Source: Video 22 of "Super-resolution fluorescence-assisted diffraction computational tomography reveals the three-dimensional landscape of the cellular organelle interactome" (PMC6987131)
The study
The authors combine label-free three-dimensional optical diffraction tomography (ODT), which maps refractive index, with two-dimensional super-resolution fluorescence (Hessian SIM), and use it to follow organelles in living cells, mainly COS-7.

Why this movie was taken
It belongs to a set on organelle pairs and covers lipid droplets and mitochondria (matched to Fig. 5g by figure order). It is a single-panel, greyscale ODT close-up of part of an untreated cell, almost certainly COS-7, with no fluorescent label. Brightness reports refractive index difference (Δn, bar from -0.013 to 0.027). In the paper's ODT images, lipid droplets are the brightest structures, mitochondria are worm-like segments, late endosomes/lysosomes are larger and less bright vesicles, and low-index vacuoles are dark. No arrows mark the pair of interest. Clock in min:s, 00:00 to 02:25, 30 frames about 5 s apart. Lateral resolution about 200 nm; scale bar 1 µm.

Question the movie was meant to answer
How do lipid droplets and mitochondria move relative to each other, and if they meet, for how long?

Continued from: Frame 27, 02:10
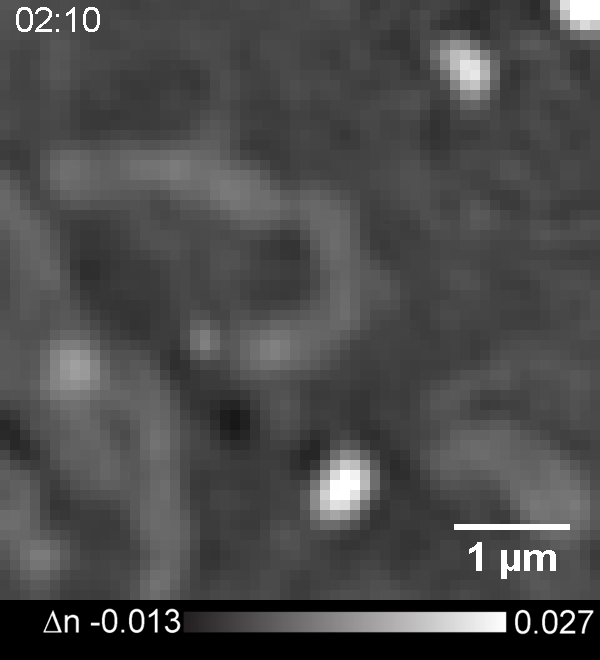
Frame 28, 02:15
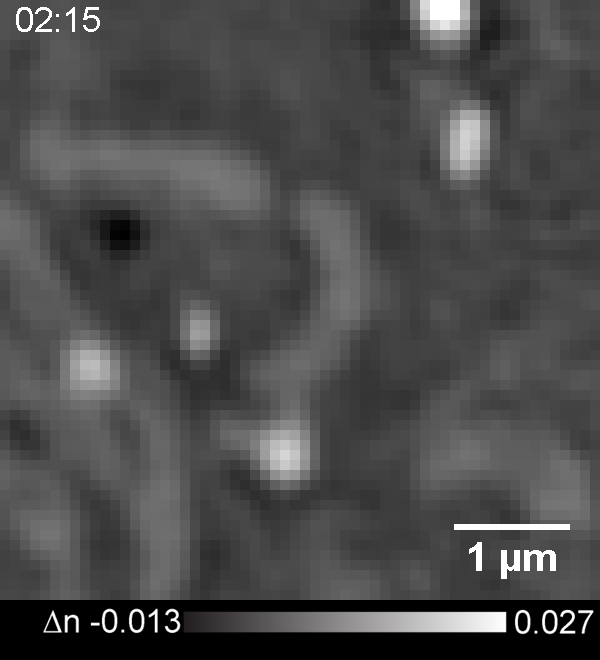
The long mitochondrion and the largest lipid droplet meet again, about 50 s after they were last seen together at 01:25. The droplet covers most of the distance, stepping about 0.55 µm back toward the tubule, whose end turns down to join it by a faint continuous edge. A second faint extension on the droplet's side may be the tip bending around it, or smear from motion. The renewed meeting shows that this pair can part and re-associate, but one frame cannot separate a tether from collision. The droplet's weaker signal fits movement or a depth change better than lipid loss.

The small droplet barely moves while the tubule leaves it by about 0.3 µm, so the contact at 02:05 was passing. The tubule's rear now separates cleanly from the arch, after about 45 s in one outline (01:25 to 02:10). End-to-end apposition that lets go would look like this, and so would a transient fusion followed by fission, which in HeLa cells can be over within a similar time (PMC3359327).

Matched by signal strength, the two isolated droplets step about 1.2 and 0.6 µm in different directions, weakening the shared pull I suggested at 02:10. A compact and much deeper low-index spot, probably a vacuole, appears beneath the arch; it may be the earlier one or another.

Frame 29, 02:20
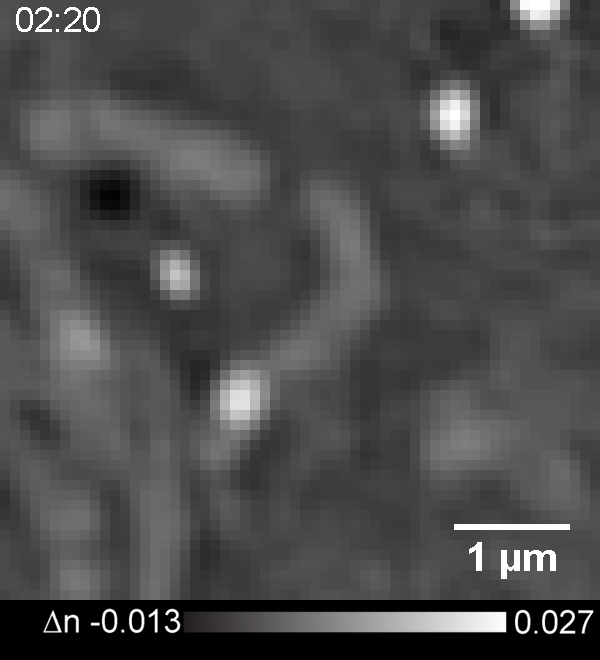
The long mitochondrion and the largest lipid droplet stay together for a second frame, so the renewed contact has lasted at least 5 s. The droplet moves about 0.6 µm while the tubule's visible flank shifts only 0.1-0.2 µm, and it remains in continuous outline with the tubule's end. The faint extension persists on the droplet's far side, now lined up with the tubule, which weakens the smear I suggested at 02:15. The mitochondrion probably passes beside or beneath the droplet, though a separate mitochondrial fragment could look the same.

This is not clear evidence for a tether. The small droplet (about 0.5 µm), the low-index spot (0.35 µm) and the network's moderately high-index body (0.25 µm) all move in broadly the same direction, suggesting local flow or a shared cytoskeletal pull with unequal effect. The small droplet moves farther into the cleft beneath the arch, away from the tubule. The low-index spot persists, supporting a real vacuole. The two isolated droplets also shift, but their identities cannot be matched securely.

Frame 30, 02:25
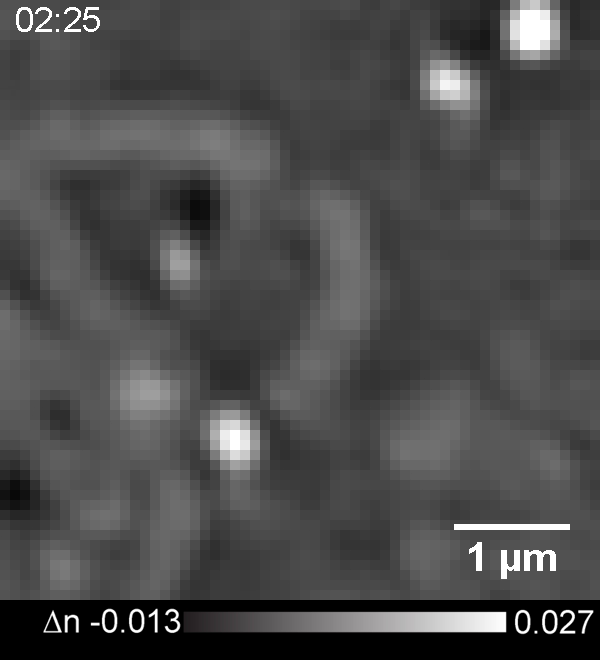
The long mitochondrion and the largest lipid droplet loosen their renewed contact, which lasted at least 5 s. The droplet moves about 0.35 µm away while the tubule's end straightens, leaving a faint gap of 0.1-0.2 µm. This is at or below the resolution limit and the droplet's halo could create it, so I cannot call it a definite release. The extension beyond the droplet is fainter and no longer lines up with the tubule, which weakens the pass-beneath reading at 02:20.

The low-index spot, if it is the same vacuole, moves about 0.7 µm to sit beside the small droplet, which shifts only about 0.1 µm. The probable lysosome travels a similar distance toward the largest droplet. The two isolated droplets approach each other, so no single flow explains these movements.

The other mitochondrion, a continuous curved tubule at 02:10, now shows two lobes joined by a faint bridge. It may be constricting before fission, or its middle may be bending out of the focal plane; one view cannot tell.

Overall, the main pair met by tubule sliding and droplet movement, stayed together about 40 s, parted, then met again briefly. That fits reversible, probably flexible coupling amid frequent brief encounters, alongside the small droplet's own stay of about 30 s at the network's edge. A molecular tether and lipid transfer remain untested here.

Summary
Lipid droplets store neutral fat, and mitochondria can oxidise the fatty acids released from it; in other work, contact sites are thought to support this exchange, although coupling through perilipin 5 was not needed for oxidation in one study (PMC8953689). Here the droplets wandered in short, often reversing steps, usually 0.1-0.6 µm per 5 s, while a long mitochondrion slid and bent. Their first near approaches, at 00:00 and 00:10-00:15, brought no lasting association. By 00:45 the mitochondrion had slid about 0.8 µm to the largest droplet, and the two stayed apposed until 01:25. The droplet shifted around the tip and at 01:15-01:20 moved partly with it, suggesting loose, flexible coupling. By 01:30 the mitochondrion's end had hooked back and left the droplet. The small droplet meanwhile kept to the edge of the mitochondrial network from 01:15 to 01:45. The long mitochondrion briefly met it at 02:05, then rejoined the largest at 02:15-02:20, and that contact looked looser at 02:25. Motor transport and active cytoplasmic jostling probably both contribute; droplets are known to move both ways along microtubules (PMC4446796). Neither microtubules nor lipid transfer was visible.

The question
The movie answers partly. Droplets and mitochondria moved mostly independently, with either partner able to close the gap. One pair stayed together for about 40 s (00:45-01:25; the 00:50 and 01:20 frames show it), had separated at the tip by 01:30, was clearly apart at 01:35 and 02:00, and re-associated for at least 5 s (02:15-02:20). The small droplet stayed against the network for about 30 s (01:15-01:45) and for shorter spells before. Other encounters lasted about 10 s or less. Such reversible meetings resemble the dynamic "kiss-and-run" contacts described for these organelles more than the stable anchoring found in oxidative tissues (PMC7769837). Movement at 01:15-01:20 was only partly shared: the droplet followed the tip sideways but also drifted away lengthwise, so coupling is likely but unproven. Apposition at about 200 nm resolution cannot prove a tether, contacts or losses between frames could be missed, and two long associations cannot give a typical duration.

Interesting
1. The long mitochondrion, nearly straight at 01:20, hooked by 01:30 as it lost the droplet, and stayed curved. Motor pull or released bending strain may have broken the coupling, or the timing may be coincidental. Bending is clear; cause is uncertain. Image microtubules and both organelles faster, with and without nocodazole or tether depletion.

2. The mitochondrion's rear met the arched mitochondrion (00:55-01:15), showed a gap at 01:20, then shared one outline with it for about 45 s (01:25-02:10, only pinched at 02:00) before separating cleanly at 02:15. This could be overlap, docking or transient fusion, which in HeLa cells can last similarly long (PMC3359327); I cannot choose between them. Matrix photoactivatable GFP would show whether contents mix, and mitofusin or OPA1 loss would test fusion.

3. Low-index bodies, probably vacuoles, appeared near the droplets from 01:55; a deep one persisted from 02:15 and lay beside the small droplet at 02:25, while a probable lysosome neared the largest droplet. Endolysosomal contact or lipophagy is possible, but chance is at least as likely; confidence is low. Longer imaging with LAMP1, dextran and a droplet dye could test it.

